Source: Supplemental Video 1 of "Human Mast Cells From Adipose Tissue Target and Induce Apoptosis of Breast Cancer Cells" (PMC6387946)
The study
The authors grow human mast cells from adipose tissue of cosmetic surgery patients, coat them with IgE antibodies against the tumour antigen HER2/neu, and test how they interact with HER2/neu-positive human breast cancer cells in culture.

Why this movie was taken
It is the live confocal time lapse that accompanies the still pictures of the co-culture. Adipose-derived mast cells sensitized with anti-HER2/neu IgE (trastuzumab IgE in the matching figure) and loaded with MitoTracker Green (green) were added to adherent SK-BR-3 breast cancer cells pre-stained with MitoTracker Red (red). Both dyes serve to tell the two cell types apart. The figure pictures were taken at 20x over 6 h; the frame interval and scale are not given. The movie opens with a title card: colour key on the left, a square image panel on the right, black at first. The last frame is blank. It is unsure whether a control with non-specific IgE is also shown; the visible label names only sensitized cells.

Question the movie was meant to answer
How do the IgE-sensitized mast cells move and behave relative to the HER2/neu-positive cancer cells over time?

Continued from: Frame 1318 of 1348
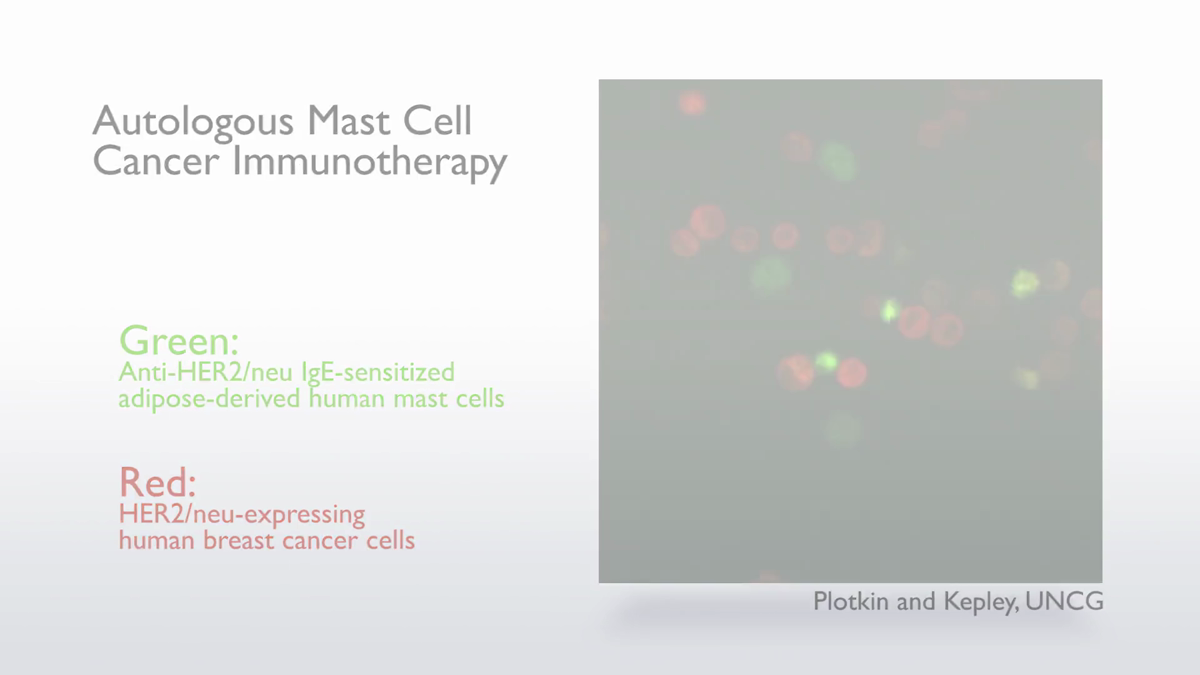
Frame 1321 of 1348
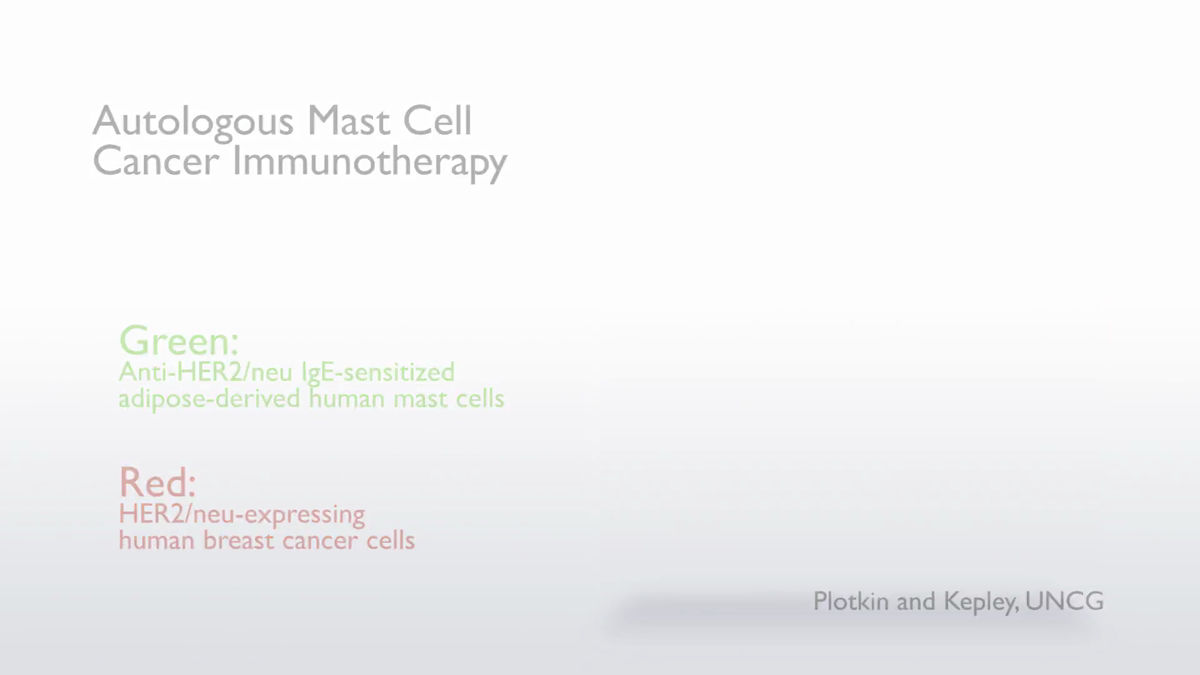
The co-culture can no longer be followed: the video's fade-out removes every mast cell and cancer cell together, leaving only the title card. Cells dying or losing dye would not vanish all at once along with their background, so this shows nothing about the fate of either cell type. The last visible state is still small mast cells lying against SK-BR-3 cells that keep their MitoTracker Red.

Taken together, the movie supports small mast cells that arrive, probably carried partly by the medium, then shift along cancer cells, squeeze between two of them and stay close through much of the recording. HER2-bound IgE could anchor them and trigger FcεRI signalling, but no non-specific IgE control has appeared, and these dyes report neither degranulation nor death directly. Specific recognition and killing therefore remain plausible but unproven here.

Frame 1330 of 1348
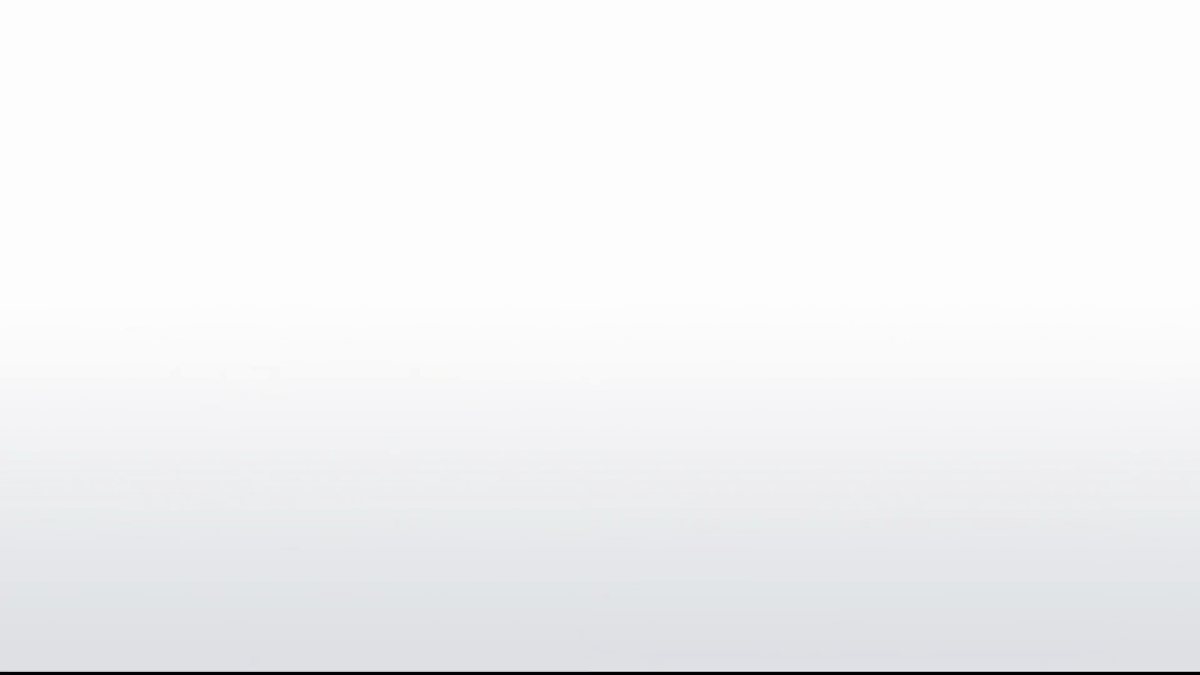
No mast cell or cancer cell is in view: only the title text fades here, leaving an empty background, so this interval says nothing more about either cell type. The label named only anti-HER2/neu IgE-sensitized mast cells until it disappeared, and no second condition has been shown. The contacts therefore cannot be divided into those held by HER2-bound IgE and those held by general adhesion.

The frame interval is unknown, so real durations are too. The complete pass holds about 70 image steps; only if it spans the 6 h of the still pictures would each step be about 5 min. That matters because FcεRI-driven granule release takes minutes in other work, whereas death caused by secreted TNF can take many hours. Intact SK-BR-3 cells at the last clear view therefore neither support nor exclude mast cell activation.

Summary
Mast cells carrying anti-HER2/neu IgE on FcεRI were added to SK-BR-3 cells, whose abundant HER2 could cross-link that IgE, hold the cells together and trigger mediator release. The movie shows one recording four times: the whole field (frames 10–361) and three closer views (370–784, 799–1117, 1129–1312); a one-image rise in MitoTracker Red at 148, 487, 895 and 1186 marks the same moment. Scattered, rounded mast cells are joined by many more in a single image step, probably by settling. Small ones then travel on similar headings: a lone cell leaves the field, a group of four stops at one cancer pair, and another stops at a second pair. One of the four overlies its target and later reappears at its edge. The mast cell at the second pair slides along one partner, narrows between the two and emerges beyond, while they separate. Large mast cells mostly stay put. Several cancer cells round up, and three divide without mast cell contact, the last just before the recording ends. Real time is unknown.

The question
The movie answers this partly. Small sensitized mast cells reach cancer cells, probably carried partly by the medium, then stay close, shift along their surfaces and squeeze between them. Large mast cells move little, and some touch no target. At 1309–1312, two small mast cells still lie against cancer cells that keep their MitoTracker Red. Directed attraction is not shown: the travellers share a general direction, and one passes every target. HER2-IgE adhesion remains a possibility, because no non-specific IgE control appears here; in later work with BT474 breast cancer cells, mast cells carrying non-specific IgE did not bind (PMC9097604). Degranulation is not reported, and no cancer cell clearly dies. As all passes show one recording, each event counts once.

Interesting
First, a mast cell deforms between two SK-BR-3 cells as they part (frames 940–1048; replay 1216–1270), becoming about twice as long as wide. It may pry them apart, but the pair had begun to loosen and round up before it arrived, so it may enter a weakening junction. I am confident of the passage, but not of the cause. Actin inhibition in mast cells, non-specific IgE and a cancer cell junction marker would test this.

Second, small, intensely labelled mast cells travel while large ones mostly stay (52–148, 385–436, 856–874). Their similar headings suggest drift of weakly attached cells; they could be less mature, or stressed. I am fairly sure of the difference, but not of its meaning. Tracking beads or unsensitized cells in the same medium, and sorting by size to measure FcεRI, KIT, tryptase, viability and motility, would separate these.

Third, cancer cells keep dividing beside armed mast cells (about 169–208 and 337–349; close up 505–568, 916–979, 1084–1117). Their daughters look ragged just after splitting, which can pass for fragmentation. I am confident of two divisions, whose daughters round up, and fairly sure of the third, whose daughters are not followed. A chromatin label with caspase and membrane-integrity dyes, over a longer recording, would tell division from death.

